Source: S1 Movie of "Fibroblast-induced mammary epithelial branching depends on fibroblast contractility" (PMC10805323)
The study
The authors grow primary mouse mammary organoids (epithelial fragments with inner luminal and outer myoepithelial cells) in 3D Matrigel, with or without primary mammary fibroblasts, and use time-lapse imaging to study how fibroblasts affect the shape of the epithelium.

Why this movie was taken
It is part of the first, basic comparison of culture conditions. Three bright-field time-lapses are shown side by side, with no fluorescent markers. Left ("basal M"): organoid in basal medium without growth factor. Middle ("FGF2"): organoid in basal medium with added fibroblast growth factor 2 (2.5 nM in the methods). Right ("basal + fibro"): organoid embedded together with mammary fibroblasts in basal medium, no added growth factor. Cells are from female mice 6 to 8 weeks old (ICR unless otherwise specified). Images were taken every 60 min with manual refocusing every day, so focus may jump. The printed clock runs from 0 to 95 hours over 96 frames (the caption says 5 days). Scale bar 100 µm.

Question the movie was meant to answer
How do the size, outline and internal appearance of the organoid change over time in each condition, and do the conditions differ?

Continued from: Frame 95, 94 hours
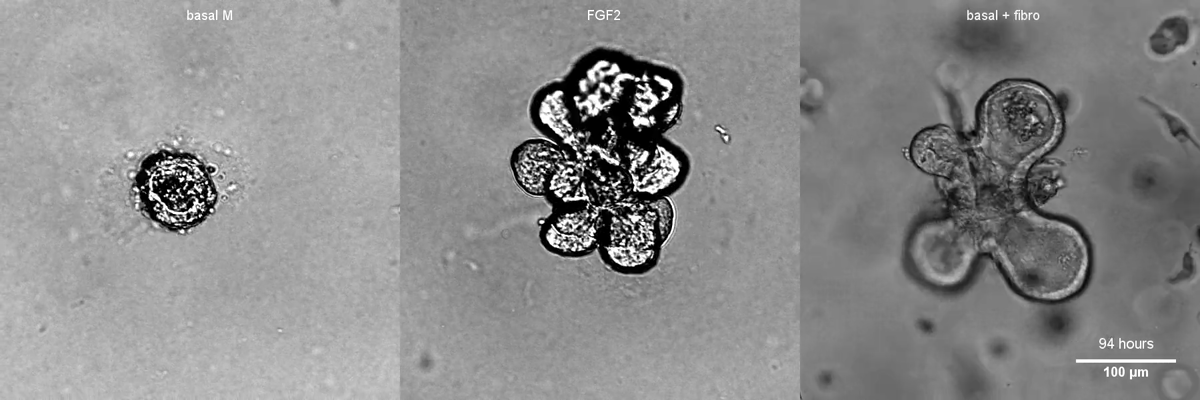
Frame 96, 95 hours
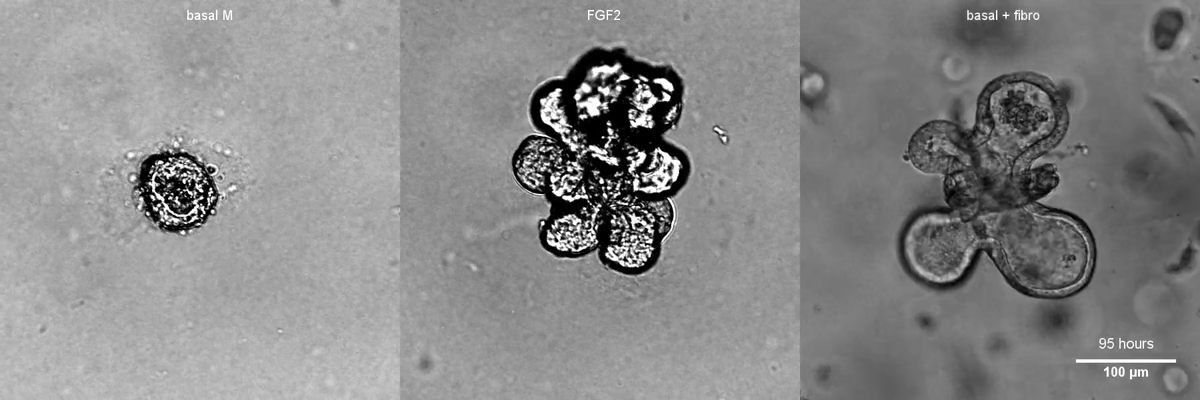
The co-cultured epithelium ends as a branched, hollow structure, with cell clusters sitting where its buds meet. Nothing was built in this last hour. Refocusing resolves existing anatomy: a continuous wall about 14 µm thick follows the buds and curves into the clefts, and the upper cavity opens toward the core through a neck. Granular clumps, probably shed cells, remain inside two buds, which strongly supports true lumens.

Dense, dark clusters, roughly 30–40 µm across, now stand out in the clefts on both sides of the core. They are probably compacted fibroblasts, placed where contraction could hold the necks, although the left one could include folded epithelium and no force is measured. The slender process above is now mostly out of focus, so its loss is not evidence of retraction.

The FGF2 epithelium keeps its crowded, dense buds, and the basal organoid stays an unbranched ball. Fibroblasts thus accompany branching without added FGF2, but with a different architecture: fewer, larger, clearly hollow buds.

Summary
Mammary epithelium can reorganise by itself, but here it branched only with FGF2 or fibroblasts. In basal medium, a two-lobed fragment about 130 µm long merged into one body by 38 hours and compacted to a ball of about 95 µm by 60 hours. It never branched, and measured about 84 µm at the end.

With FGF2, a 50–60 µm cluster grew from the first day, elongated from about 50 to 67 hours, then stopped lengthening and budded, ending as a dense, many-budded body of about 230 by 180 µm. FGF-driven proliferation is the likely engine, though no divisions were resolved.

With fibroblasts, a 160 µm rod rounded up within 12 hours without clear growth and became a walled cyst by 38 hours. Fibroblasts flattened on its surface from about 41 hours without denting it. The cyst then swelled from about 130 by 154 µm at 48 hours to 170 by 165 µm at 65 hours, as more fibroblasts converged. Between about 64 and 74 hours its wall folded inward beside them, and deepening clefts divided it into four buds by 82 hours. Fibroblast contraction probably helped: in a companion movie of this study, a cyst with Myh9-depleted fibroblasts stayed largely round while its control branched. Secreted signals, lumen pressure and proliferation may also have contributed.

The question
Yes, the conditions differ. The basal organoid compacts, rounds and never branches (0, 29, 95 hours). The FGF2 organoid enlarges several-fold, elongates and develops many crowded buds, with no convincing lumen (60, 74, 95 hours). The co-cultured organoid becomes a hollow cyst, swells, then folds into fewer, larger buds, at least three with clear cavities (29, 60, 74, 95 hours).

The movie answers clearly for outline, but only partly for size and interior: starting sizes differ, refocusing alters edges, and contrast obscures interiors in the organoids without fibroblasts. One organoid per condition cannot show how typical these outcomes are, or establish mechanism. The basal and FGF2 outcomes do match other cultures, which report cysts, or budding when growth factors such as FGF2 are added (PMC8988230).

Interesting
1. The co-cultured epithelium hollows and swells first and folds later, whereas the FGF2 epithelium elongates and then buds without a visible lumen. This suggests two routes to branching. I am fairly sure of the order in co-culture, less so of the missing FGF2 lumen. Confocal imaging of actin and apical markers, with EdU labelling, would test both.

2. Fibroblasts touched the cyst about a day before it folded, and later seem to switch from extended, exploring cells to compact clusters at the bud necks by 94–95 hours. The delay may mean that several cells must gather, or that the cyst must first swell. Their position is moderately certain, their role speculative. The Myh9 companion movie supports a need for fibroblast contractility, but that organoid also started smaller. Ablating labelled fibroblasts at a cleft, before and after it forms, would separate tightening from settling.

3. The basal organoid shows an inner ring from about 67 to 91 hours, perhaps a small lumen or a core inside a wall. Its size is steady until 88 hours, then its outline drops by nearly a fifth in area, partly with a focus change. Granules around its rim could be shed or dying cells. This is tentative. Caspase reporters, apical markers and three-dimensional volume measurements would test it.

